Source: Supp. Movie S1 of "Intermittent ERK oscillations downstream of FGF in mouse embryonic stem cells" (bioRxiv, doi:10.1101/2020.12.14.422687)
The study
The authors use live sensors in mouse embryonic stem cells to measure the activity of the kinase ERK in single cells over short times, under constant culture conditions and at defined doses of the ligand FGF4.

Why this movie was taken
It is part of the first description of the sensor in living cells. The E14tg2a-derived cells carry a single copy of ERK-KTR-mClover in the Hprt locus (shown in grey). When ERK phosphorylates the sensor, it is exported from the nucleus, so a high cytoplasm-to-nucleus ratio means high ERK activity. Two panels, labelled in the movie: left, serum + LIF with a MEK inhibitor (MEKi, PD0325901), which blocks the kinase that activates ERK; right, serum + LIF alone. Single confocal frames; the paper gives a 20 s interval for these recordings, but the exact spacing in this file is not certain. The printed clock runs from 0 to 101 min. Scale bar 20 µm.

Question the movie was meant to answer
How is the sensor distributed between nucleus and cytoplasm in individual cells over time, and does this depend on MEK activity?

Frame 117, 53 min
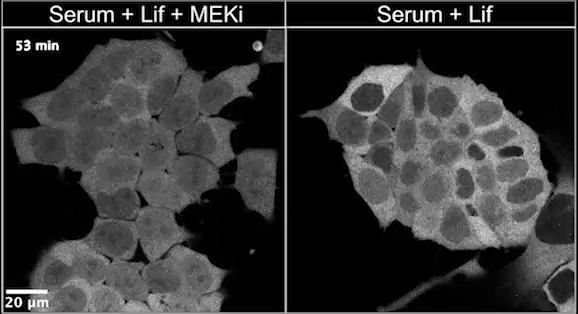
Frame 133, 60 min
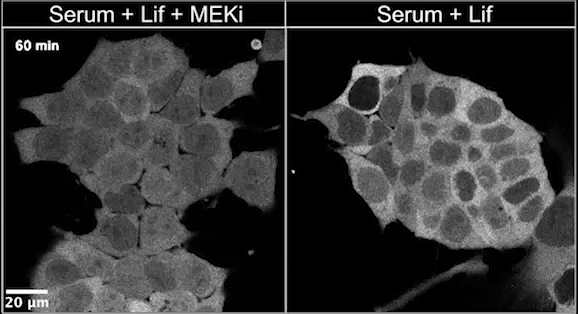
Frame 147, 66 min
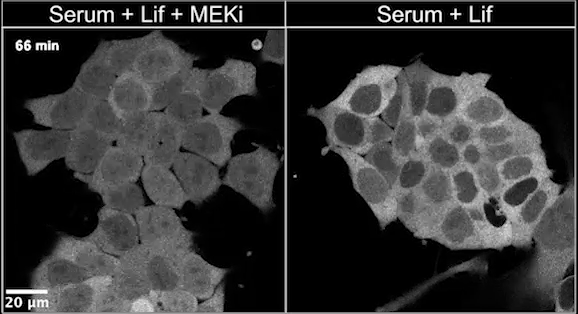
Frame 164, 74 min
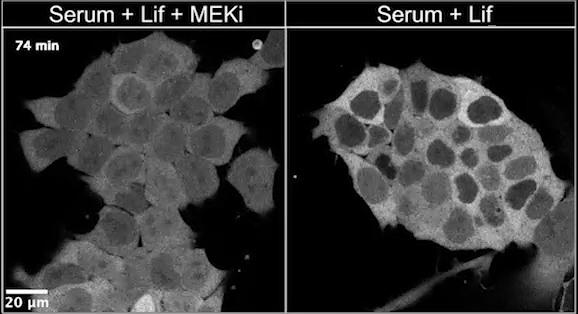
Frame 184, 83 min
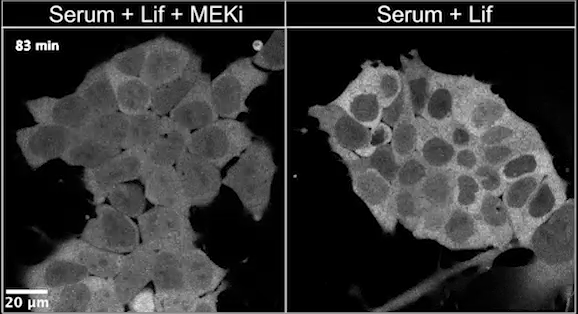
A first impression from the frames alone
Two touching cells alternate ERK export, almost in antiphase, for about two cycles. In the frames the upper nucleus is the darker one at about 60, 66 and 74-75 min. The lower one is the darker at about 63, 71 and 77 min, when the upper has refilled. Each cell therefore returns every 6-8 min while the pair stays offset by about half a cycle. From about 89 min both are depleted together and the pattern is lost. The notes describe these cells separately and read opposite changes as independence. Sustained alternation would instead suggest coupling, for example a local inhibitory or delayed relay. Two independent oscillators of similar period could also hold an offset by chance for this long, and the sheets sample only every 2-3 min.

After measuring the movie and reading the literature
Neighbouring stem cells pulse out of step, briefly
One pair of touching mouse embryonic stem cells switched ERK on in turn, three pulses each over about 18 minutes, but the offset then slipped and touching pairs in general alternate no more often than distant pairs, so there is no sign that contact causes it.

First, what cannot be run here: no perturbation of contact or ligand, and no lineage, exists for this pair. The tests that could be run came out against coupling.

What is seen. In one serum + LIF colony, one pair of touching cells alternates. The upper nucleus empties at 60.3, 67.2 and 75.0 min, the lower at 63.1, 70.8 and 77.7 min, and the full-rate montage shows it frame by frame. Nuclear intensities correlate at about -0.8 over frames 133-171 with four filters. A common focus change, bleaching or the file's 15-frame keyframe rhythm would move both nuclei together.

What is inferred. The cells pulse every 7-8 min, the interval the paper reports as most common. Two clocks with one period keep any starting offset for several cycles. Coupling should hold or restore it. Instead the lag goes 2.8, 3.6, 2.7, 2.3 min, the lower cell makes one broad pulse, the phase slips through full turns, and the correlation turns weakly positive.

How unusual is it? Sliding the upper cell's own trace gives an equally strong window in 8.6% of shifts, and other cells' shifted traces in 7.2%. Of 210 active pairs after frame 115, 5.7% reach it. In its own window the pair ranks 2nd of 210, and its longer phase locking is in the top 4-9%; these favour the finding, but the window was picked for its alternation.

Does contact matter? Windows with r at or below -0.8 occur in 4 of 35 touching and 13 of 175 non-touching pairs here, and in 3/20 vs 33/151, 11/73 vs 116/707 and 7/71 vs 106/709 in Fgf4-mutant cells at 2.5, 5 and 20 ng/ml FGF4: 13% against 15% overall. A phase-based criterion gives 22% against 20%. No comparison departs from shuffled positions. Two hints went the other way: a strict contact criterion in S1 gave 2 of 5 pairs, both with the lower cell, and whole-trace antiphase locking at 2.5 ng/ml gave 2/20 vs 2/151 (p=0.07), absent at 5 and 20 ng/ml. A slight neighbour phase consistency at 20 ng/ml, with mixed phases, is only a lead.

In print. The source figures that show this experiment plot traces without positions, and I found no pair analysis. The nearest paper reports synchronised ESC pairs, adjacent or not. The remaining novelty is one alternating pair and a null neighbour test in one serum + LIF colony and three FGF4 panels.

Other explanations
Local inhibitory or delayed coupling: predicts a stable or restored offset and enrichment among neighbours; neither seen. A brief or pair-specific interaction is not excluded: 0.08. | Shared input with delay: would raise neighbour correlation; zero-lag neighbour r is 0.080 vs 0.019 permuted in S1 (p=0.08), 0.087 vs 0.026 at 2.5 ng/ml (p=0.09, includes one nucleus counted twice), near zero at 5 and 20: 0.02. | Mechanical or z-shift or ROI bleed: whole nuclei change and a smaller ROI gives the same C/N trace, but areas were not measured: 0.02. | Keyframe artefact: well under 0.01. | Sister-cell relation: not testable, lineage unseen. | The direct tests (blocking contact or ligand, known lineage) cannot be run on these files.

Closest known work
PMC10257726 (opened by passages) is nearest: EKAREV FRET in mouse ESCs, serum + LIF. Same: ERK pulses about 10 min apart and pairwise comparison within colonies. It reports synchronised pairs (r = 0.73, 0.83 at zero lag; others with lags within +/-25 min; 108 correlated pairs from 161 cells), adjacent or not, daughters not synchronised. Different: 3-min sampling, and no antiphase in the passages read. PMC8918804 (published source paper, opened by passages): same cells and period; no pair analysis found. Left as new: only a description of one alternating pair plus the null neighbour test. Aoki et al. 2013 is seen only as a reference, not opened.

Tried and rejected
Gap-based touching criterion: only 5 (with L) or 3 pairs, too few; it favoured the finding with L (2/5) and opposed it without L (0/3 vs 20%). Delaunay neighbours used instead; counts differ between checks (31 pairs, all tracks) and 38 (35 pairs, active tracks only). Neighbour locking at 2.5 ng/ml was one split nucleus (PLV 0.92). Area masks failed. The flat outside cell gives r to -0.9 with many cells through one slow pulse; removing it leaves 3/35 vs 9/155. Automatic tracks were checked by overlay at six times in S1, and in S2 only at the seed frame.

